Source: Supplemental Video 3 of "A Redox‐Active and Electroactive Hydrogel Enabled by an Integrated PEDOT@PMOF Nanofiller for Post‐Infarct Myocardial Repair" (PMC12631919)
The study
The authors make an alginate hydrogel (AlgMA), graft it with a cell-adhesion peptide, T16 (TAlg), and load it with manganese-porphyrin MOF particles coated with polydopamine (PMOF), with or without the conductive polymer PEDOT. They test these gels on cultured cells and in a rat model of myocardial infarction.

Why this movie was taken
It is one of four movies (Videos S1-S4) of calcium in neonatal rat cardiomyocytes, isolated from left ventricles and seeded on the surface of different hydrogels. The cells carry the calcium indicator Fluo-4 (green, brighter when intracellular calcium rises) and are filmed live by confocal microscopy. There is a single panel without labels. The movie's caption does not name the gel; by the usual order of the groups it is probably TAlg/PMOF (peptide and MOF particles, no PEDOT), but this is unsure. The file has 30 frames; the frame interval is not stated and no scale bar is shown.

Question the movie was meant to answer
Does calcium in the cardiomyocytes on this gel change over time, and how does the timing compare between cells and regions of the field?

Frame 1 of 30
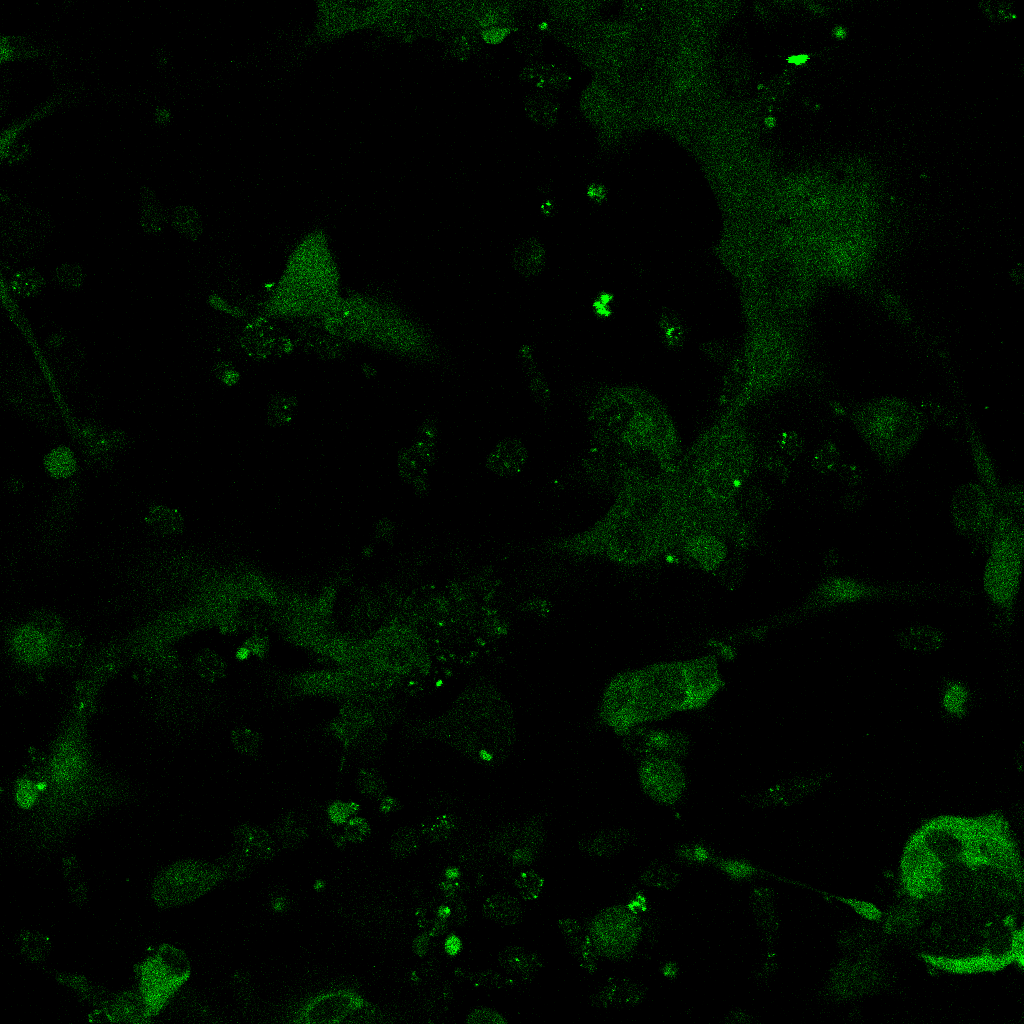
These are neonatal rat ventricular cardiomyocytes settling on a soft hydrogel, probably one bearing the adhesion peptide, where they must attach, spread and reconnect before they can beat together. In such cells, an action potential normally opens L-type calcium channels, and the calcium that enters releases more from the sarcoplasmic reticulum. Cytosolic calcium rises, myofilaments contract, then SERCA and the sodium-calcium exchanger clear it. Gap junctions pass the depolarisation on, so well-coupled neighbours should flash almost together and isolated cells should keep their own time, as in cultured neonatal rat ventricular cells (PMC3338611). Fluo-4 reports that cycle, and the movie tests whether it runs here and how far it is shared.

The culture is only partly connected. Spread cells merge into a broad, branching sheet beside bare gel, and a second strand lies apart from it; a few thin processes bridge gaps, while many cells remain rounded and single. The sheet holds dim, diffuse Fluo-4, which could be calcium between beats, but one frame cannot separate phase from dye loading or cell thickness. The brightest spread cells, including a large one with dark, vacuole-like spaces, may be caught in a transient, or be calcium-loaded or stressed. Small speckled bodies are probably dying cells or dye trapped in organelles. Some spread cells may be fibroblasts, since no marker identifies myocytes.

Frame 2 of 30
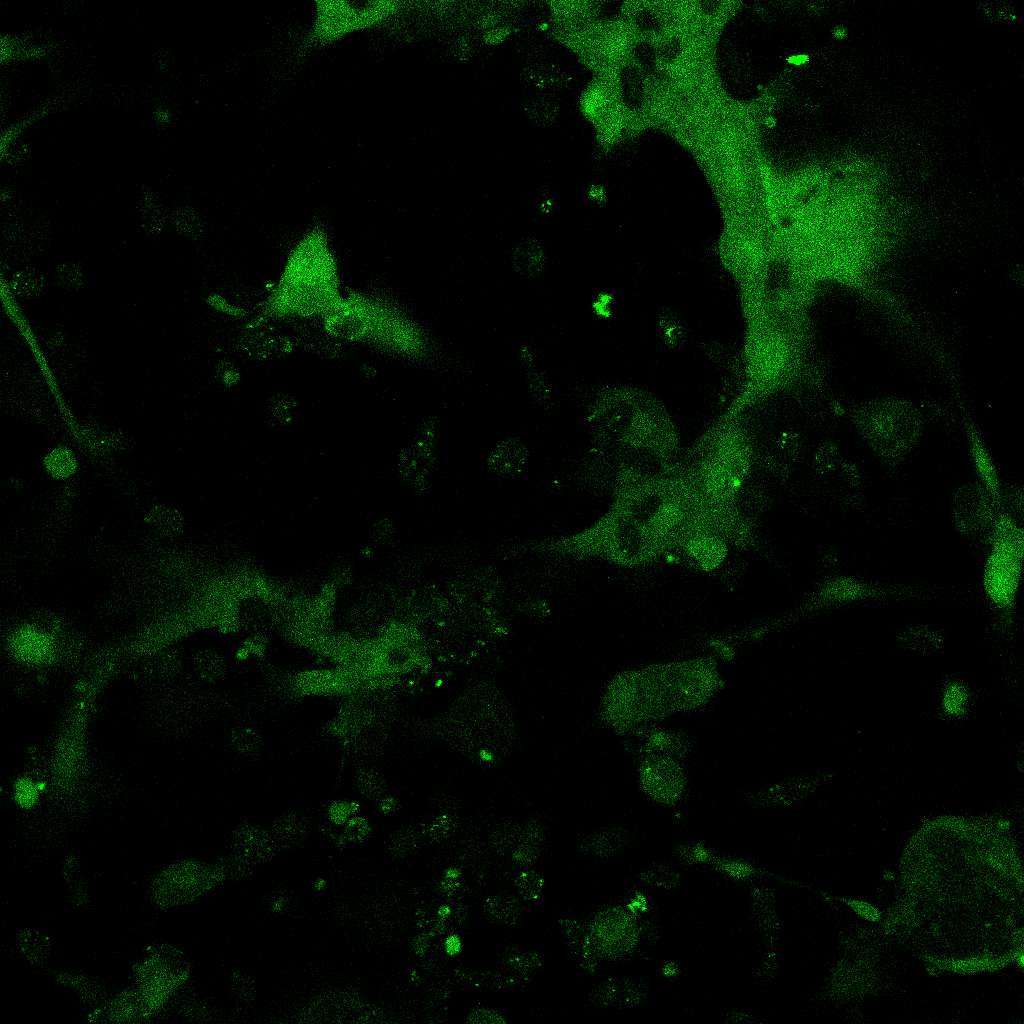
The connected sheet has entered a calcium transient: Fluo-4 roughly triples along its upper arm and almost doubles in its lower lobe, all within one frame interval. A rise this broad fits an action potential passing through gap junctions and triggering sarcoplasmic reticulum release, but the sampling is too coarse to show where it began. The isolated pair on bare gel and the spindle cells at the right edge about double, and the arch and inner end of the separate strand brighten too. With no visible bridge to the pair, its timing could be coincidence or hidden contact.

The lower cells are one step further on. The large cell at lower right, the blocky cell above it and a few cells along the bottom were bright at frame 1 and have now dimmed, and the strand's lower end, already raised then, rises no further. If the confocal scans slowly from top to bottom, one shared beat starting late in the first scan would look like this; a separate, earlier firing of the lower cells is the alternative. Either way they were probably caught in transients, which weakens my suggestion of calcium overload. Dark spaces in the large cell faded with its signal while similar ones appeared in the bright sheet, so they are probably bodies or compartments that do not share the rise. Most rounded, speckled cells barely change.

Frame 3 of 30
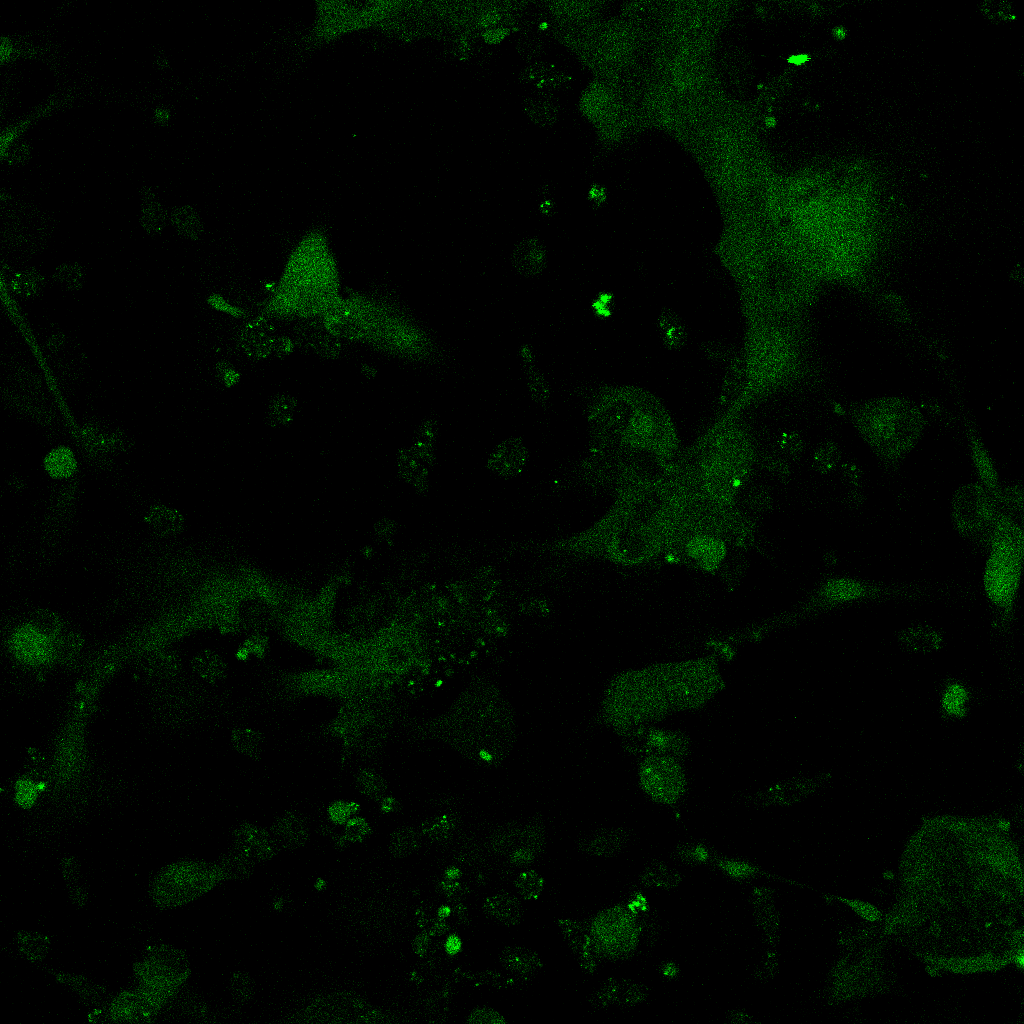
The sheet is now recovering from its transient: Fluo-4 falls along the whole upper arm and its side patch, and less in the lower lobe, which had risen less. Cytosolic calcium is probably being pumped back into the sarcoplasmic reticulum by SERCA and out through the sodium-calcium exchanger. A rise and fall over successive frames fits a beat-like cycle better than sustained overload or gradual bleaching. The side patch stays brighter than the adjoining arm, from slower clearance, a later start or simply thicker cells.

The dark spaces in the arm blend into their surroundings as it dims, supporting the idea that they mark cells or compartments that did not share the rise.

The isolated pair, the separate strand and the upper spindle cell at the right edge also dim, more modestly. The pair has now risen and fallen with the sheet, but one cycle cannot prove coupling. The large lower-right cell and the blocky cell stay near their lower level, and the triangular cell beside the sheet barely changes, so activity is still not shared by every cell.

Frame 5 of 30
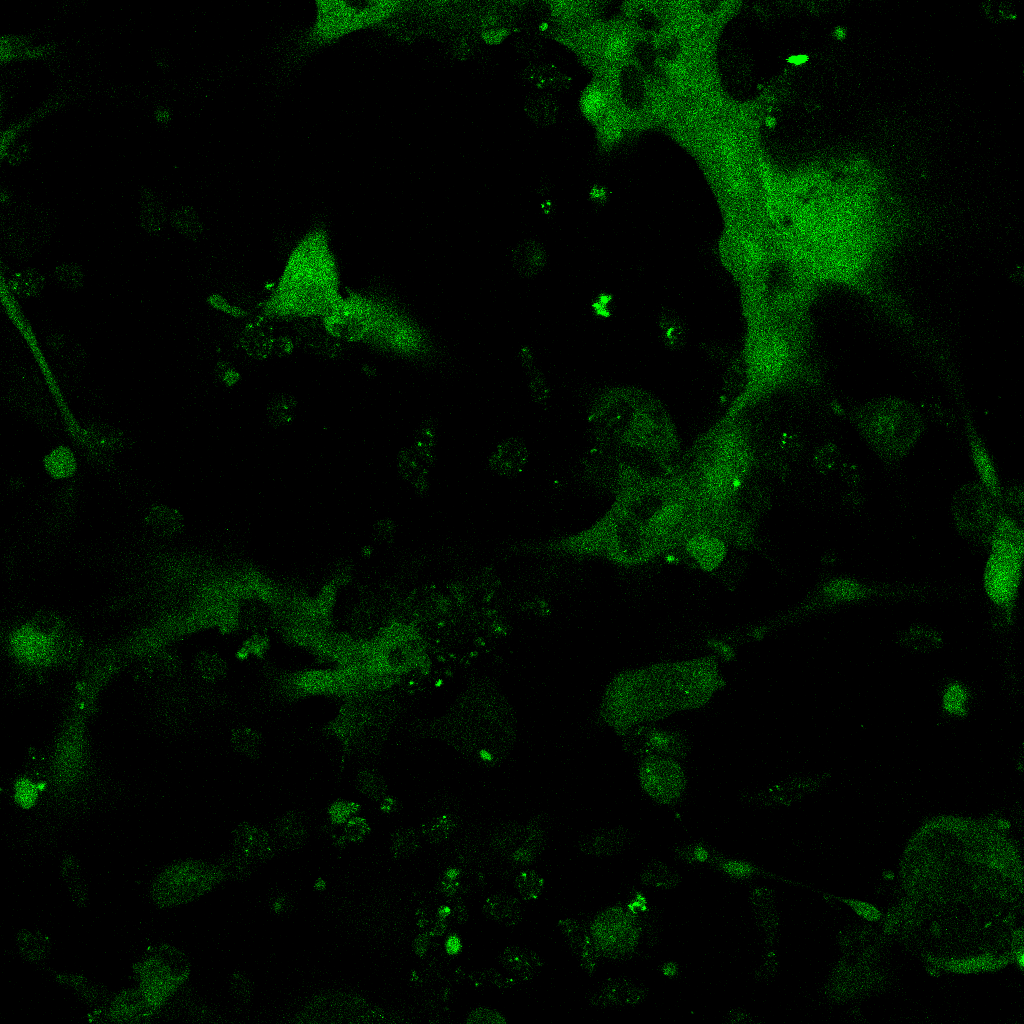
The culture fires again three frames after its first beat, so the calcium cycle repeats. At frame 4 the sheet is still clearing calcium and is dimmer than before, while the large lower-right cell, the blocky cell, a few cells along the bottom and the lower end of the separate strand brighten. By frame 5 these have fallen back, and the whole sheet, its side patch, the isolated pair, the spindle cells and the upper part of the strand have risen.

The lower cells have now led the sheet by one frame twice, which again suits one nearly shared beat starting partway down a slow top-to-bottom scan. The strand supports this: it is one continuous structure, yet its lower end lights in one frame and its upper part in the next. A real delay remains possible.

The pair follows the sheet a second time, making hidden coupling or common timing likelier. The triangular cell and most rounded cells stay silent, so they are probably non-myocytes or uncoupled.

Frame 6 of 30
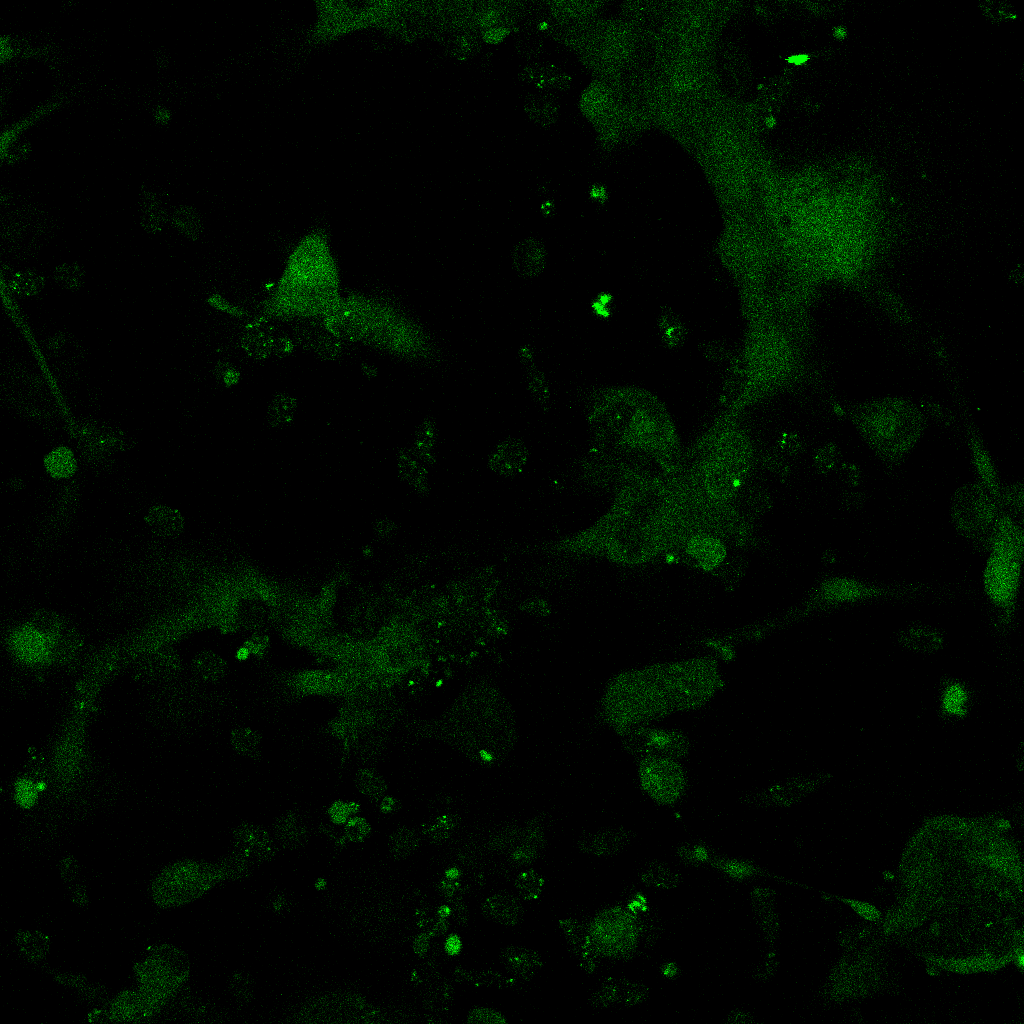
The sheet is clearing its second calcium transient, much as it did one frame after its first. Fluo-4 falls along the whole upper arm and, less steeply, in the lower lobe, which had risen less, probably through SERCA and the sodium-calcium exchanger. The side patch again stays brighter than the adjoining arm; this repeat makes a stable local difference, such as thickness, dye loading or slower clearance, likelier than a chance late start.

The faint process between the side patch and the right-hand spindle cells dims with the sheet, so it may be a living, coupled bridge, though contact is not proven. The isolated pair and the strand's upper part also dim, while the large lower-right and blocky cells stay low. Nearly all active cells are therefore between transients, as at frame 3, which fits one roughly shared rhythm sampled by a slow scan. The triangular cell and the rounded cell above the lower lobe hold steady, arguing against bleaching as the cause of the fall.

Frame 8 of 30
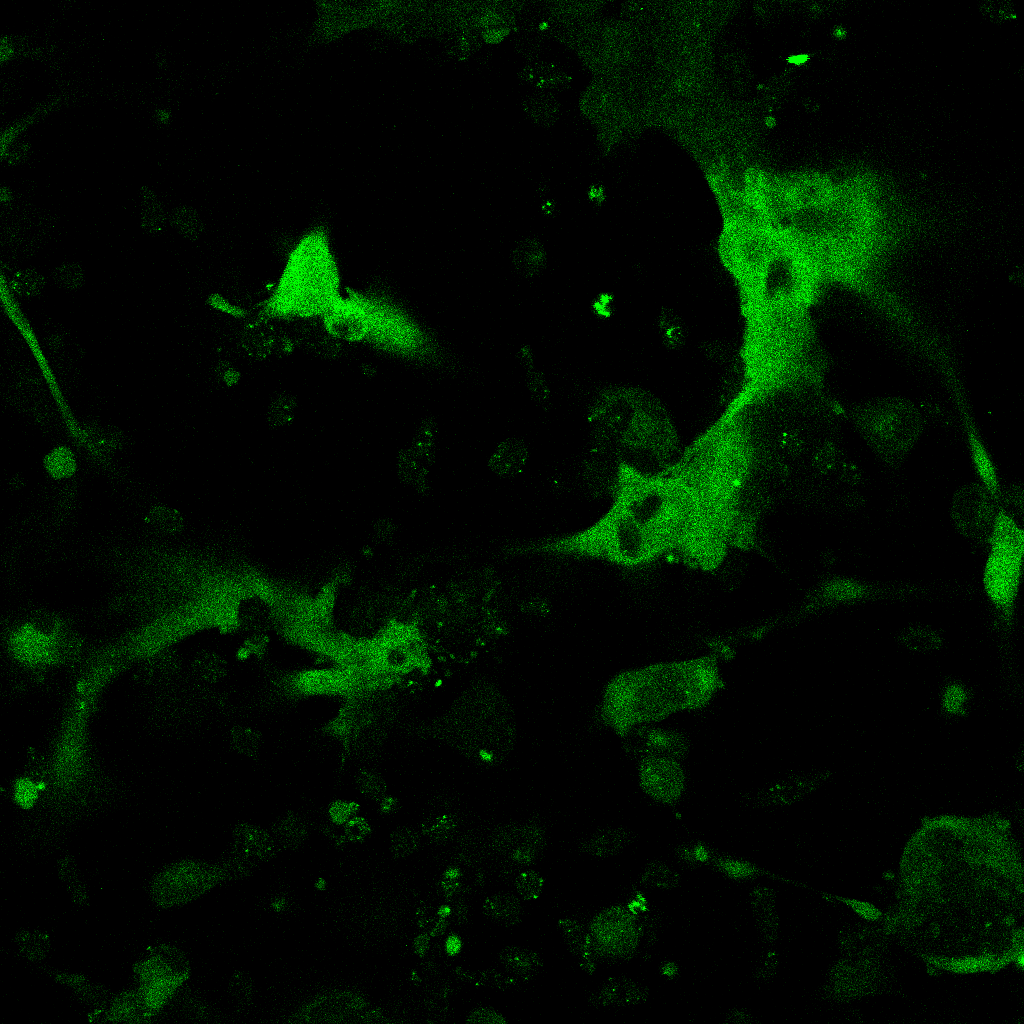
The culture fires a third calcium transient, about three and a half frames after the last if scanning is continuous, following further clearance at frame 7. Fluo-4 surges through most of the sheet, now including the lower lobe, and rises in the isolated pair, the separate strand, the right-hand spindle cells and the process reaching toward them.

The blocky cell now brightens with the sheet and the large lower-right cell slightly, instead of one frame ahead, which argues against a fixed delay. The uppermost sheet and the cells at the upper left edge stay dim, with a nearly level boundary across the arm. A shared beat starting early in a top-to-bottom scan would explain this, though blocked conduction at the top remains possible. The lobe's earlier weak rises then probably reflected late sampling, not weaker release.

Paired dark ovals in the lobe and blocky cell take almost no part in the rise, so they are probably silent bodies overlapping active cells, or vacuoles. A fainter oval inside the side patch, just below the onset boundary, also lags its cytoplasm; it could be a nucleus that calcium has not yet entered. The triangular cell stays silent.

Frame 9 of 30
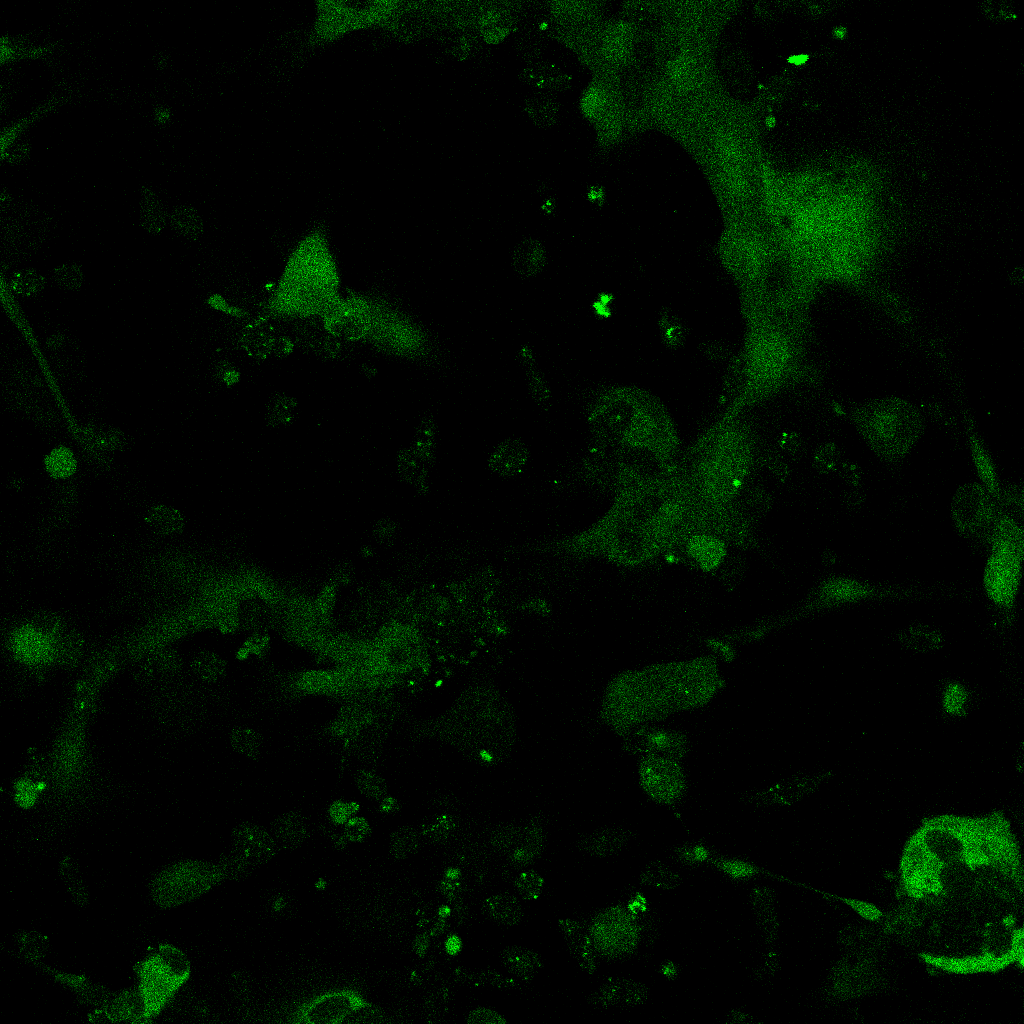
The sheet is clearing its third transient. Fluo-4 drops along the lower arm and in the lobe, the isolated pair, the blocky cell and the strand, and the side patch again stays brightest. Most of the patch's remaining signal lies in the oval that lagged at frame 8 and now outshines the cytoplasm around it, as a nucleus would. In isolated ventricular myocytes the nuclear calcium transient starts later and decays more slowly than the cytoplasmic one (PMC6373492). A rounded body in the lobe, which about doubled during the surge, likewise falls late and now stands out from its neighbours.

The uppermost sheet and upper-left cells, dim at frame 8, are now moderately brighter. This argues against complete conduction block at the top and fits a slow scan that missed their peak and caught their decay, although a true delay could look similar.

The large lower-right cell and several cells along the bottom now brighten strongly, while the blocky cell above them dims. They may be starting a fourth beat late in this scan, unusually soon after the third, or firing separately as a local group. If the beat is shared, the sheet should rise in the next frame.

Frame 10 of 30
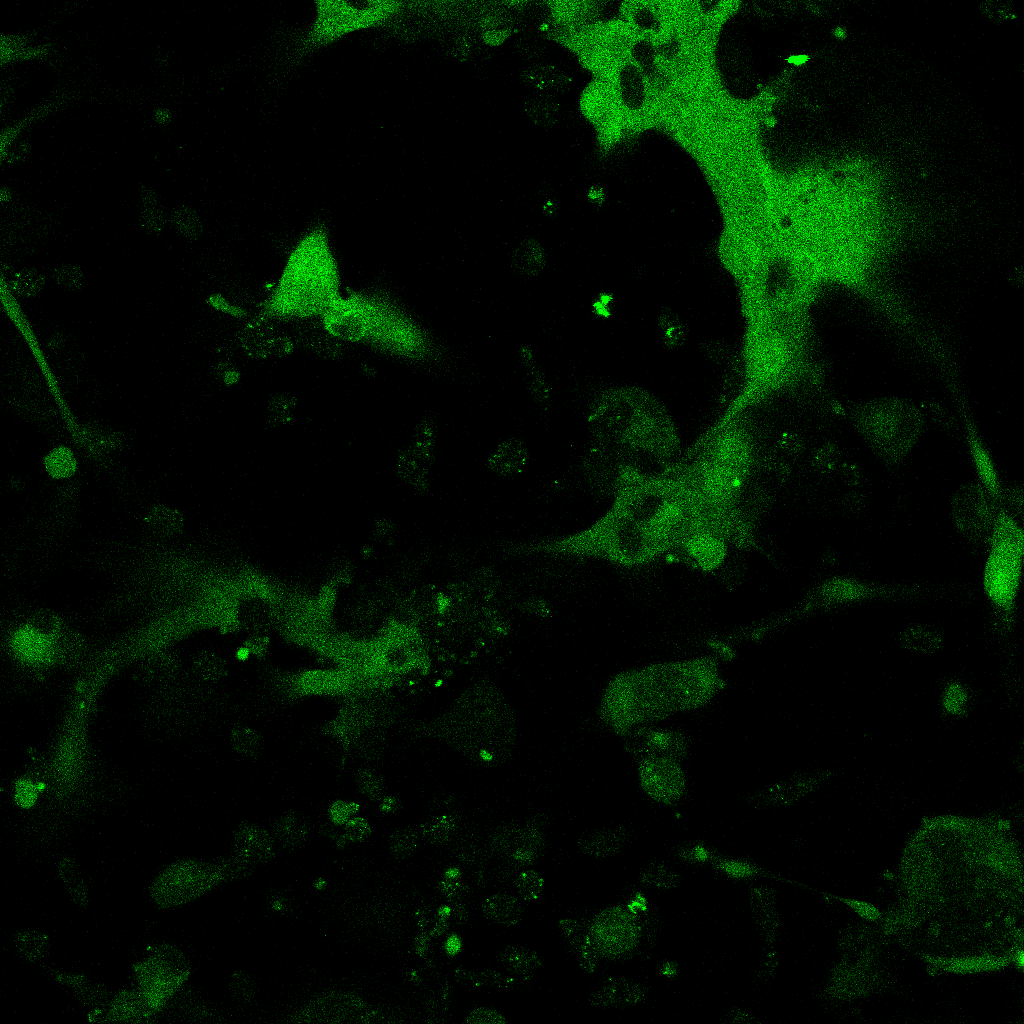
The sheet fires a fourth calcium transient, as the previous note predicted for a shared beat: the large lower-right cell and the bottom cells rose at frame 9 and have now fallen, while Fluo-4 surges through the upper arm and side patch. The uppermost sheet and upper-left cells, missed last time, take part fully, so conduction there is not blocked. The isolated pair and right-hand spindle cells rise again, with the process between patch and spindles filling along its length, which strengthens the case for a coupled bridge.

The lobe, the separate strand and the blocky cell rise less. A slow downward scan catching progressively later decay would give this gradient.

The rhythm is less regular than I first implied: this beat follows the third by roughly half the earlier spacing. An early, ectopic beat or a rate change could explain that. The triangular cell and the rounded cell above the lobe remain silent, so the rise is selective.

